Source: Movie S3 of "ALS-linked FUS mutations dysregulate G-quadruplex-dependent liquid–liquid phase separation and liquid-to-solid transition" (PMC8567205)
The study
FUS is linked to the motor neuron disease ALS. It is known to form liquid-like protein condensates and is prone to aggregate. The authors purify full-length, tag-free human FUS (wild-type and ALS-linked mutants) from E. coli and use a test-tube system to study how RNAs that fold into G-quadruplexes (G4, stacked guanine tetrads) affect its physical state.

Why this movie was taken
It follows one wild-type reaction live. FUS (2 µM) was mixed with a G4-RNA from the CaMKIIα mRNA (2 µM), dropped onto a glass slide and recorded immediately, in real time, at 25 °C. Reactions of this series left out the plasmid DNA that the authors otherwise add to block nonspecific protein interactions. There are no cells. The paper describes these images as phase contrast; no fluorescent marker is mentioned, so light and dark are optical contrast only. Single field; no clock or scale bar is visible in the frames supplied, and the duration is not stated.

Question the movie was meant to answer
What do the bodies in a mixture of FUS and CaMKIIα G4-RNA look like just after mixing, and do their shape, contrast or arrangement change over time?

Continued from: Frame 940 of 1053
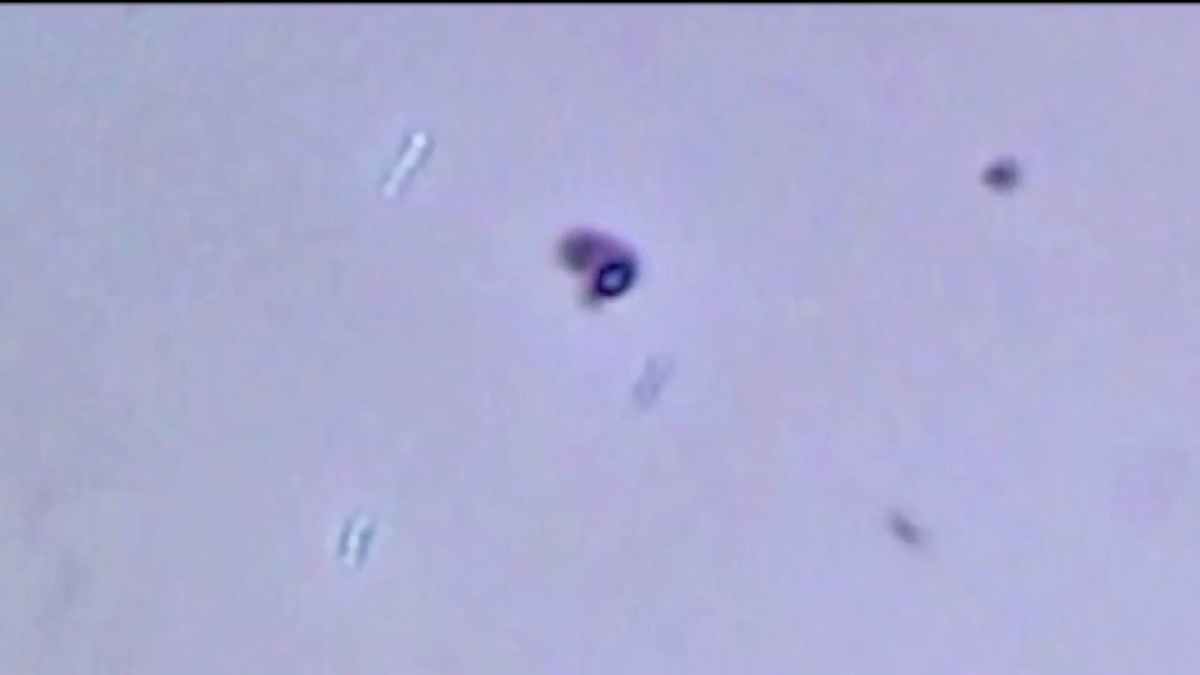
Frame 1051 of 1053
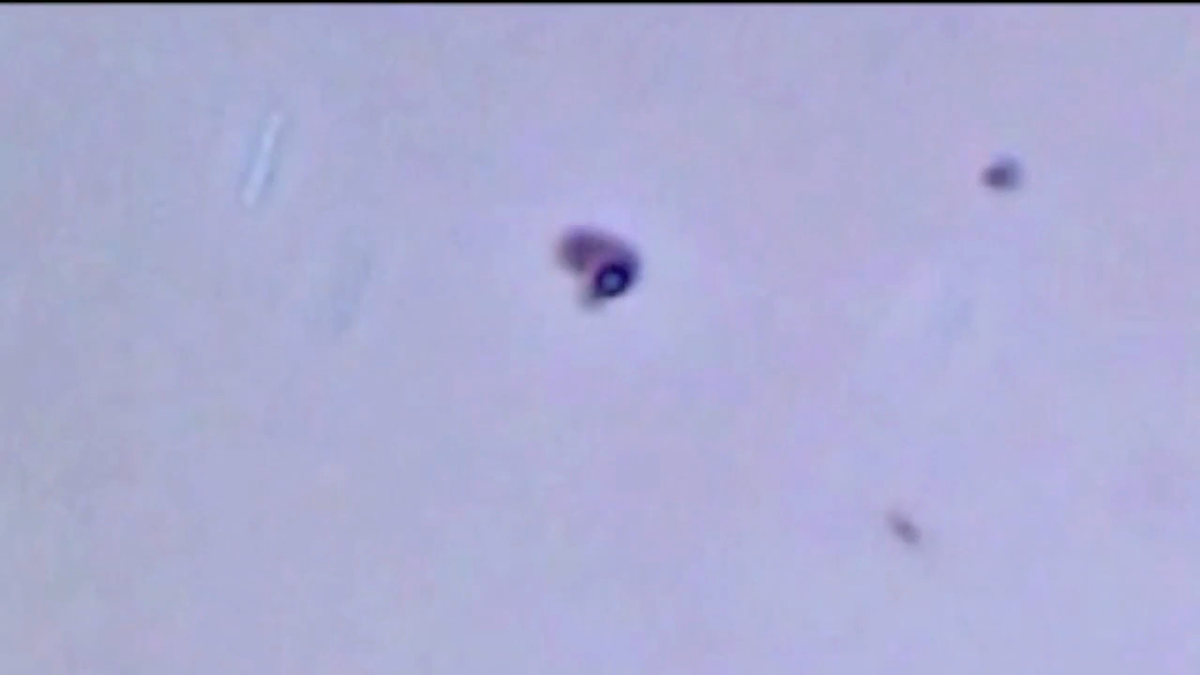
The FUS–RNA mixture ends with its attached bodies converted to dark, irregular forms while flow still supplies and removes free assemblies. As the drifting bodies leave, the field briefly holds just the central cluster, the second attached body and the rod; new assemblies then arrive, so the emptying was transport, not dissolution. One faint assembly overlaps the second attached body and passes on about a third faster than the bright newcomer, probably at another height.

The large droplet's core keeps darkening and survives only as a small, dim ring within a thick rim. Its neighbour stays spread along its edge, and the lobe does not retract. The earlier collapsed bodies, and the rod, look paler and softer than before, perhaps because collapsed material thins out over the glass or lies slightly out of focus.

The movie thus shows droplets that attach, lose their bright cores in sequence and join into an irregular cluster without rounding up. That is the behaviour expected of a liquid-to-solid change. It is not direct proof of solidity, because contrast and shape do not measure how freely molecules move, and spreading on the glass could contribute.

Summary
Purified FUS and a G-quadruplex RNA form compact assemblies without cells or energy, probably through RNA binding plus weak contacts between disordered FUS regions. FUS and its C-terminal RGG box bind other neuronal G4-RNAs with nanomolar affinity (PMC7018707). The assemblies are present by frame 1, so their formation is not seen. Flow carries most past, and blur stretches them into streaks.

The attached bodies collapse one after another. A small droplet lands beside a large one near frame 30 as a bright-cored ring; its core closes by about frame 110, and it becomes dark and roughly 40% wider in area by 180. The large droplet stays bright and round until the gap to this dark body closes (about 325–350). It is then pulled against it, deforms at the contact, and loses its core steadily from about 400 to the end. A third droplet lands alone near 565 and is dark by about 690. None of these changes reverses, and the central pair becomes one irregular cluster that never rounds up.

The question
Largely answered for appearance. Just after mixing, the bodies are compact, and those seen sharply are round with bright cores, as expected of liquid droplets. Attached bodies change: cores shrink and darken, outlines spread and become irregular, and two neighbours join. Free bodies keep arriving with bright cores to the end.

This sequence fits droplets passing from liquid to solid-like aggregates. Field-wide defocus is excluded, because the large droplet's core stayed constant while its neighbour's closed. Companion recordings with another G4-RNA (PSD-95) show the same bright-ring-to-dark change in a single droplet, and in one that stuck to a dark aggregate. Still, contrast and shape do not measure molecular mobility, spreading on glass would also remove the lens-like core, and there is no RNA-free control.

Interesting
First, the large droplet rested on the glass for more than 300 frames unchanged, then deformed and collapsed after touching the collapsed body. The solid-like body may have seeded it. Confidence is moderate: one case here and one similar companion case, but the third droplet here, and a solitary one in a companion recording, collapsed with no visible neighbour. Bringing trapped droplets into contact with collapsed or fresh ones would test it.

Second, only attached bodies were seen to convert, after very different delays. In a companion recording one resting droplet stayed bright for about 380 frames before darkening, and another stayed bright throughout. The glass may start the change at random. Interfaces are known to matter: FUS droplets form solid beta-sheet at their surface over days to months, although RNA binding prevented it there (PMC11288893). Confidence is low to moderate, since free bodies leave too soon. Passivated versus bare glass, with photobleaching recovery, would test it.

Third, the cluster gained dark material in the notch and a lobe on its free edge from about frame 440 onward, with no arrival seen. Spreading of the collapsing droplets is likelier than capture. The earliest dark bodies and the rod later pale, so the rod may be an older collapsed body. Confidence is low. Labelled FUS and RNA imaged in three dimensions would show whether height falls as area grows.

